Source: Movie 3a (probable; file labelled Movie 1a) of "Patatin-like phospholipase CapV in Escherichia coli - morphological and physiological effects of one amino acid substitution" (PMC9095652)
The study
The authors overproduce the phospholipase CapV, or a variant with one amino acid changed (Q329R), from an arabinose-inducible plasmid in E. coli, and examine cell shape, motility, cell division, lipids and biofilm formation.

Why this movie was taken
It belongs to a time-lapse comparison of MinC, an inhibitor of FtsZ-ring formation, in cells carrying empty vector pBAD28 (a), pCapV (b) or pCapV Q329R (c). This is most likely the vector control. The strain is PB318, an MG1655 derivative expressing mCherry-MinC; red shows where MinC is. Single panel, fluorescence microscopy of live cells on an agarose pad, 7 frames. Frame interval and scale are not given.

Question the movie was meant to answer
Where is mCherry-MinC within the cells, and does its distribution change over time?

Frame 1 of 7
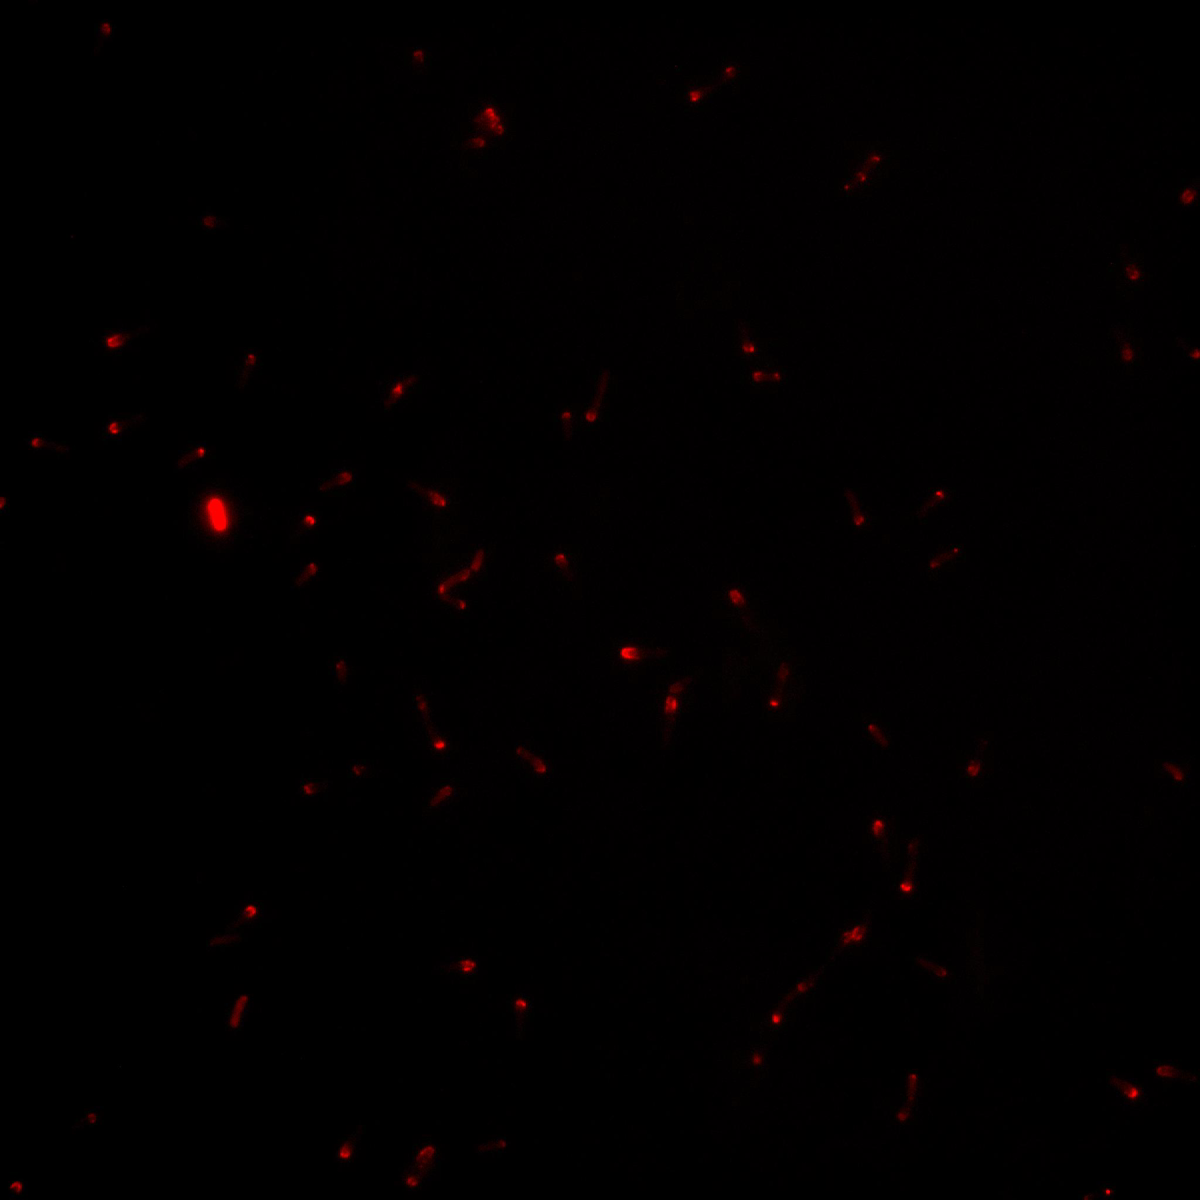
These E. coli cells use the Min system to keep division at midcell, and mCherry-MinC shows where its inhibitor sits. MinC blocks assembly of the FtsZ ring but does not find the membrane by itself: ATP-bound MinD binds the membrane and recruits it, and MinE triggers ATP hydrolysis that releases both. In other studies of E. coli, this cycle carries MinC to the far pole and back in about a minute (PMC3856364), with a reported range of 40-120 s (PMC10369030), so its time-averaged level is lowest at midcell, where FtsZ can assemble. The series asks whether CapV or CapV Q329R disturbs this behaviour; this movie is probably the empty-vector baseline.

In most cells MinC is now gathered at one pole, with only a faint signal through the rest of the body. In several, it forms a U-shaped cap lining the cell end, as expected for protein held on the membrane by MinD. A few cells carry signal at both ends or more evenly along their length, which could mean MinC is in transit, or that two cells lie end to end or are dividing. One cell is intensely filled from end to end, probably through abnormal accumulation or cell damage; its signal exceeds the recorded range, so detail inside it is lost and I would not take it as typical. The polarity fits oscillation caught at one instant, but only later frames can show whether MinC switches poles.

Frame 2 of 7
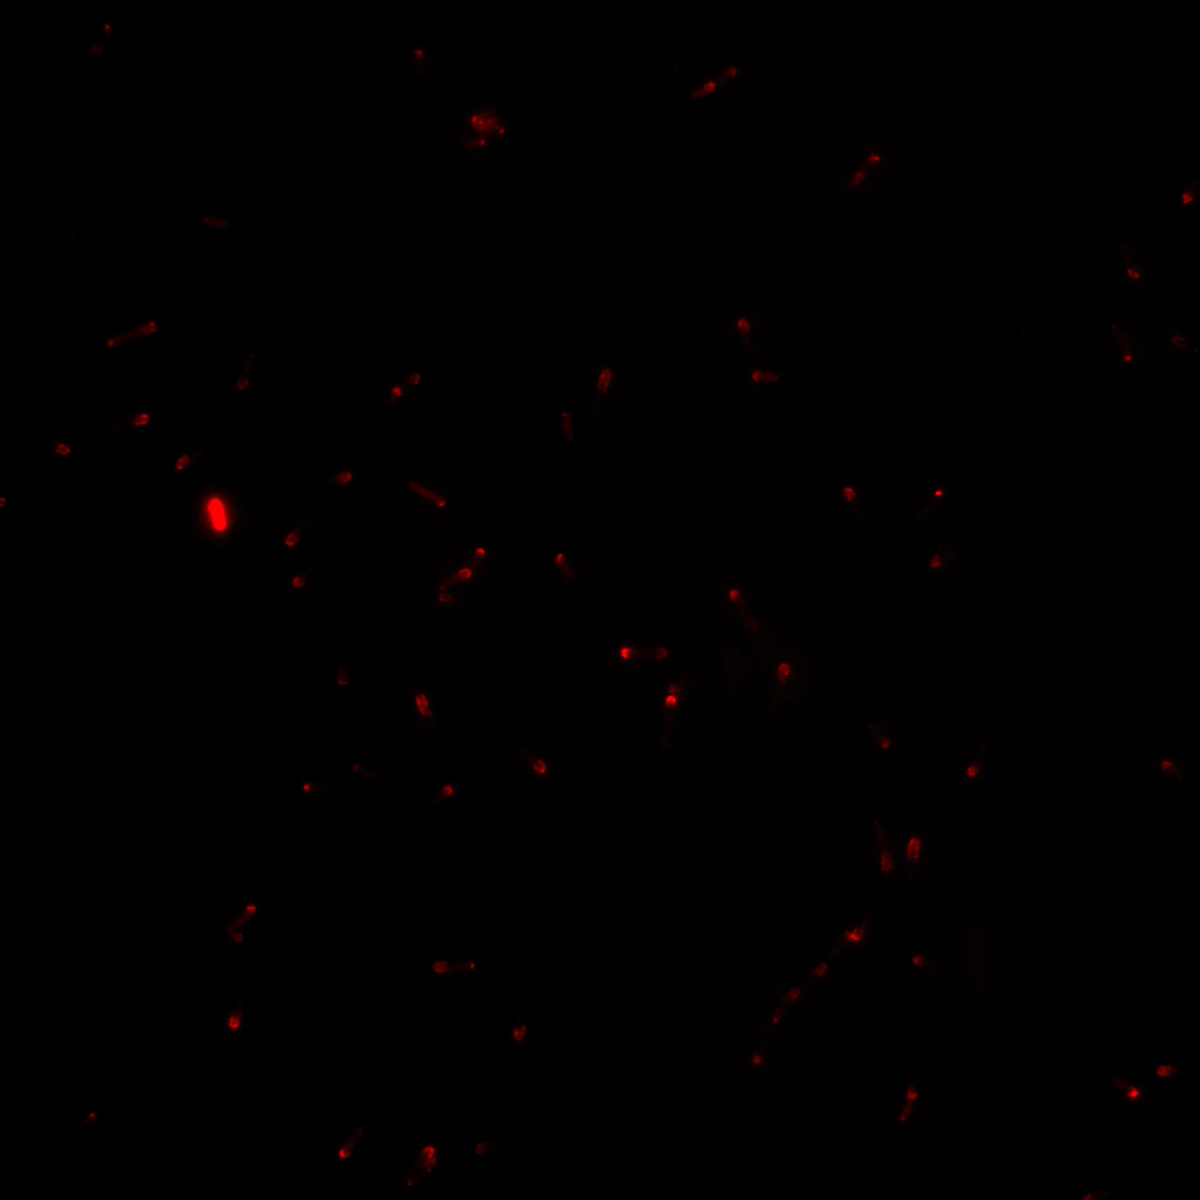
MinC is changing poles, so the polarity in the first frame was one phase of a moving pattern. In many cells the mCherry-MinC cap has left its old end and re-formed at the opposite one, while the cells themselves stayed in place. This is what MinD and its passenger MinC should do: MinE strips them from one polar membrane, and MinD rebinds ATP and the membrane at the far pole, recruiting MinC again.

Some cells are caught mid-transfer. One that had a long U-shaped cap now keeps only a compact spot at that pole, with new signal at the other. Two cells that showed this pattern earlier now have a broad cap at the formerly faint end, supporting the transit reading for at least some two-ended cells.

Other cells keep the same pole, so neighbours are probably out of phase, each running its own oscillator. With an unknown frame interval, complete cycles could be missed. The intensely filled cell is unchanged, consistent with MinC not cycling there.

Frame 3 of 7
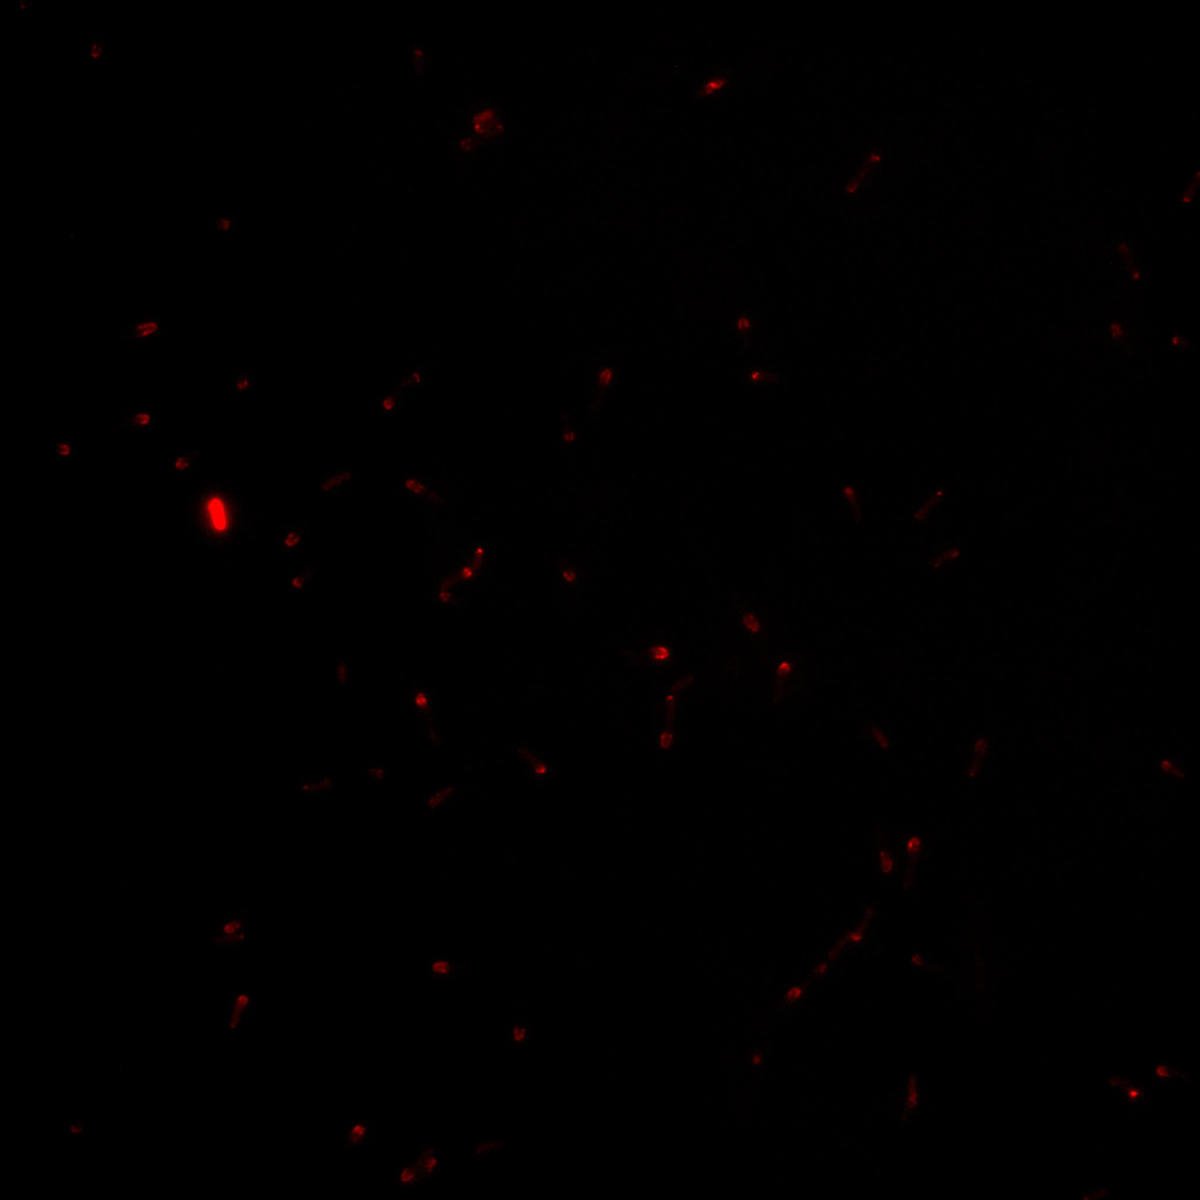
MinC transfers that were half done in the previous frame have now finished, so two-ended signal in these cells was a stage of the oscillation. In one cell near the centre, the bright pole has emptied and its dim opposite end now carries a U-shaped cap. Other two-ended cells have likewise resolved to one cap, at the end where the new zone was forming.

Donor poles appear to empty in an order. In two cells, a long cap has shrunk to a compact spot at the same pole, while in others a small polar spot remains as signal builds at the far end. This fits work showing MinE concentrated at the rim of the MinD zone, eroding it poleward; MinE is not visible here. A few cells are faint and nearly even, probably with MinC between membrane sites.

Neighbours remain at different phases. Because many cells appear to progress from one stage to the next, the frame interval is probably shorter than a cycle, though skipped cycles remain possible.

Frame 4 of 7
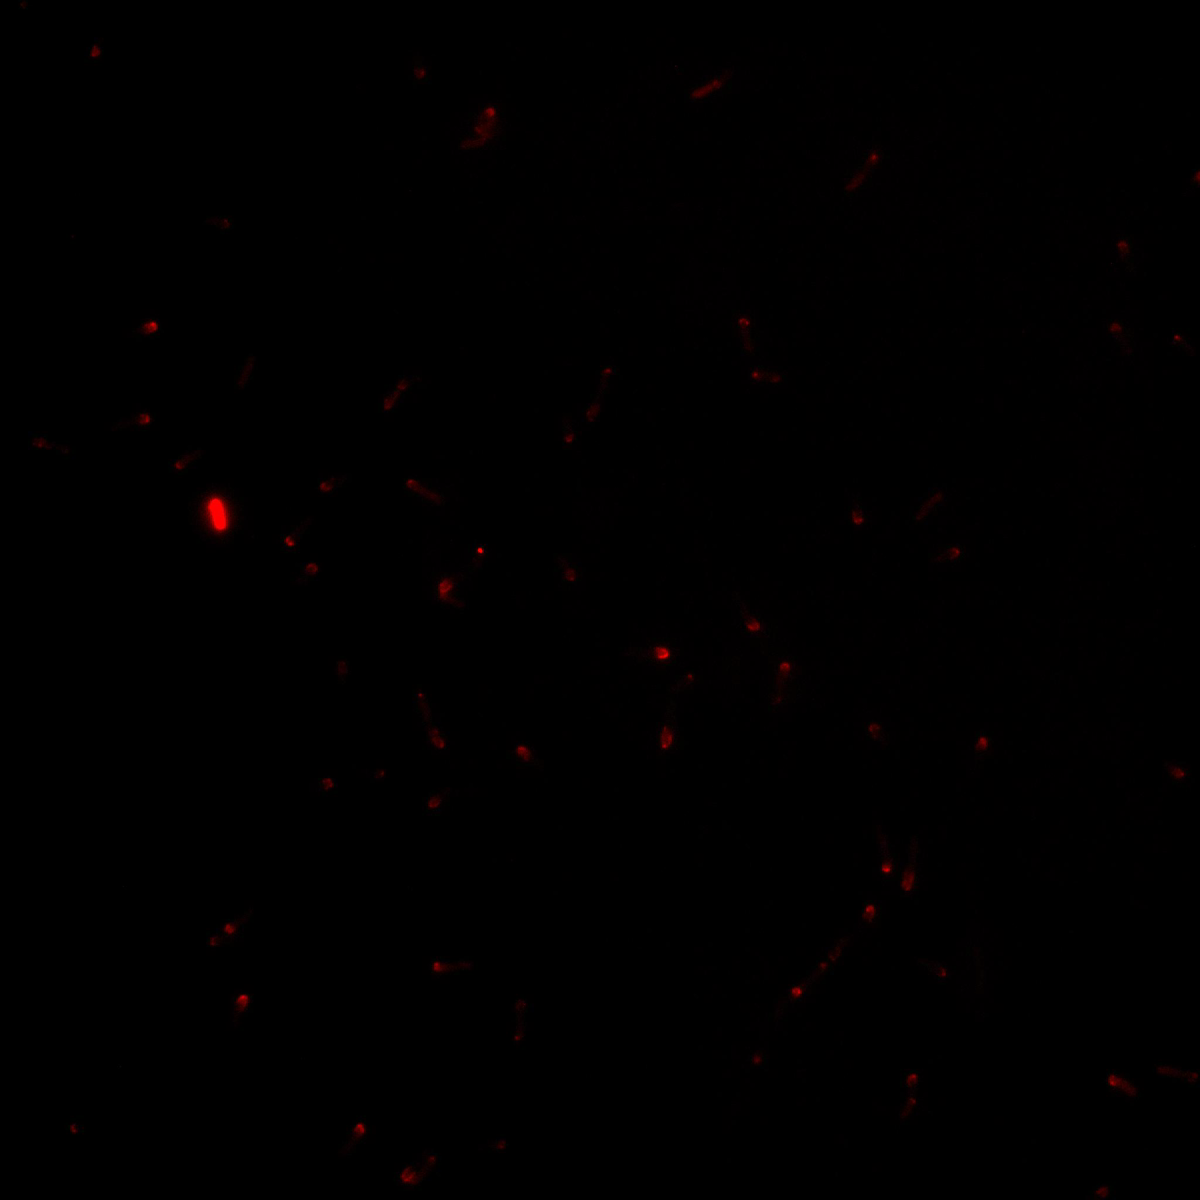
MinC in several cells that were faint and nearly even has now gathered into a cap at one end, which supports reading that state as a brief stage between membrane sites. MinD has probably reloaded with ATP there and recruited MinC from the cytoplasm. The reverse step also appears: a few previously capped cells, including one with a bright polar spot, now carry weaker signal along much of their length, as expected when MinE releases MinD and MinC.

Other cells have switched poles outright. Near the centre, one cell has exchanged a compact spot for a U-shaped cap at its opposite end, while another retains a tiny spot at its old pole as a broad cap builds at the far one. Broad caps elsewhere have shrunk poleward without switching yet.

Neighbours, even side by side, remain out of phase, so the cycling is cell-autonomous. The intensely filled cell still shows no redistribution.

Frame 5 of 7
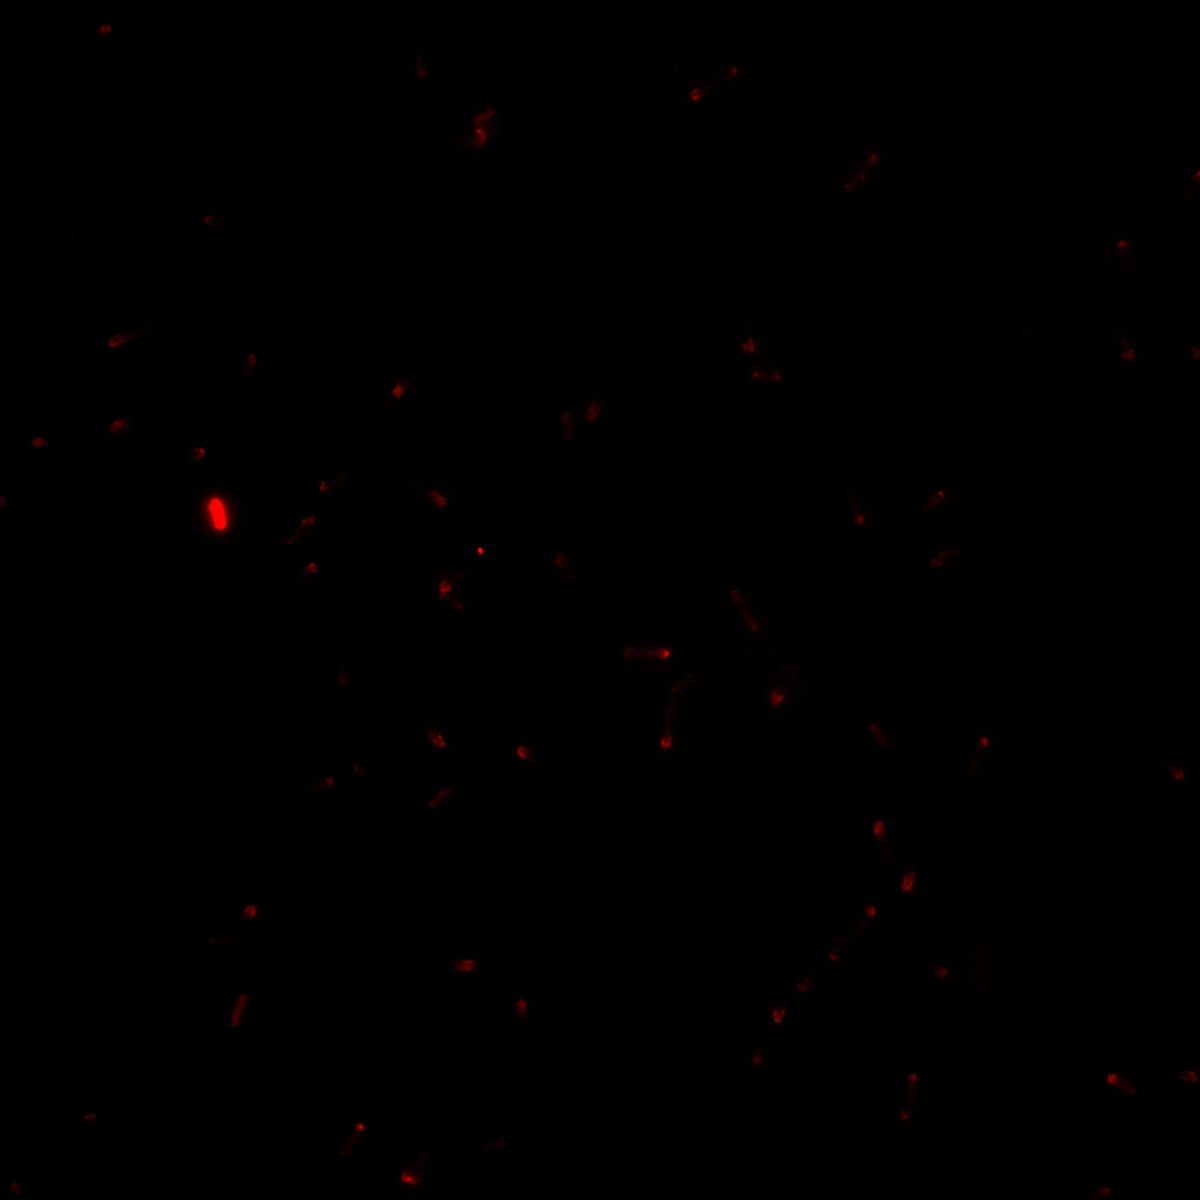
MinC in many cells has taken the next step of its cycle, and a cell's stage in the previous frame often predicts what it does now. In the side-by-side pair, both cells held MinC at the same end. The one reduced to a compact spot has now built a cap at its opposite pole, while the one with a long cap has only shortened it. A spot therefore probably marks a zone that MinE has almost dismantled, and a long cap an earlier stage.

The bright central cell shows the step before transfer: its U-shaped cap has shrunk to a spot while faint MinC spreads along the body toward the far end, probably as MinD is released, reloads ATP and rebinds there. Other capped cells have become nearly even, while some even or two-ended cells now have a single cap.

Some caps remain at the same pole, consistent with different phases or, possibly, slower cycling. The intensely filled cell remains static.

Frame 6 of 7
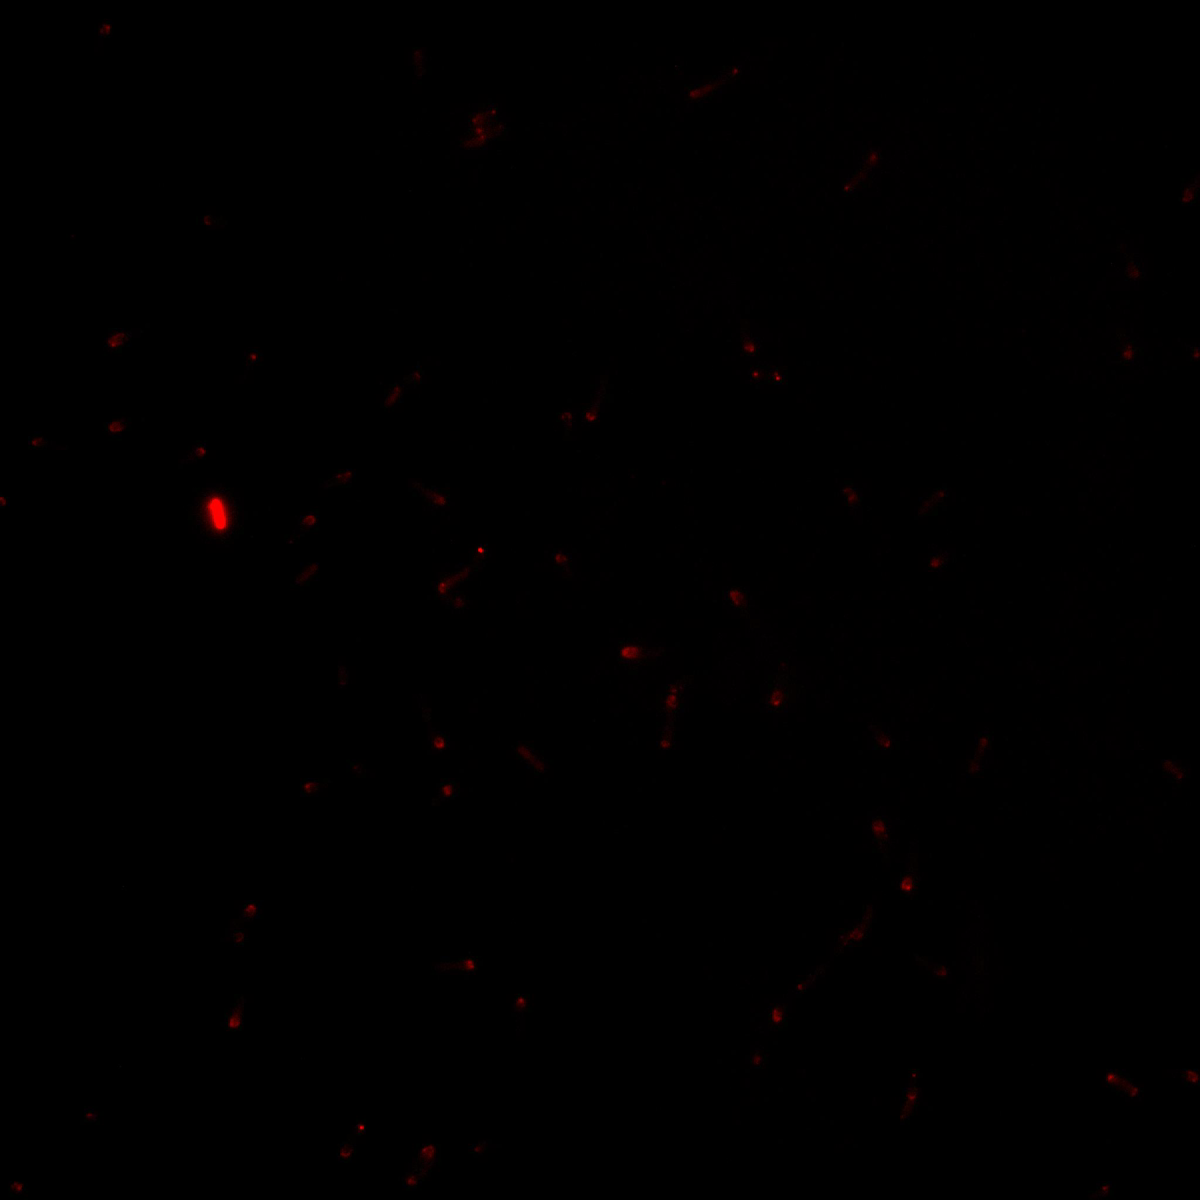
MinC has come back to where it started in many cells, so the switching repeats. In the bright central cell the transfer that was beginning is complete: its spot has gone and a broad cap fills the opposite end, where faint signal had been spreading, so MinD has probably rebound there and carried MinC with it. That end is the one it occupied in the first frame, so this cell has made a full cycle in about five frame intervals. Of the cells clearly polarised in both the first frame and this one, 27 of 34 hold MinC at the same pole again, whereas most were at the opposite pole in the fourth frame.

Cells elsewhere have made the neighbouring steps: a nearly even long cell now has a cap at one end, a capped cell has become even, and a long cap has shrunk to a compact polar spot.

A few two-ended bodies behave differently. In one, MinC at the two outer ends has given way to signal near the middle. I would guess these are late-dividing or newly separated sisters, each with its own oscillator, whose zones now lie against the shared septum. Without the cell outlines, a mid-length zone in one long cell cannot be excluded.

The intensely filled cell still shows no redistribution.

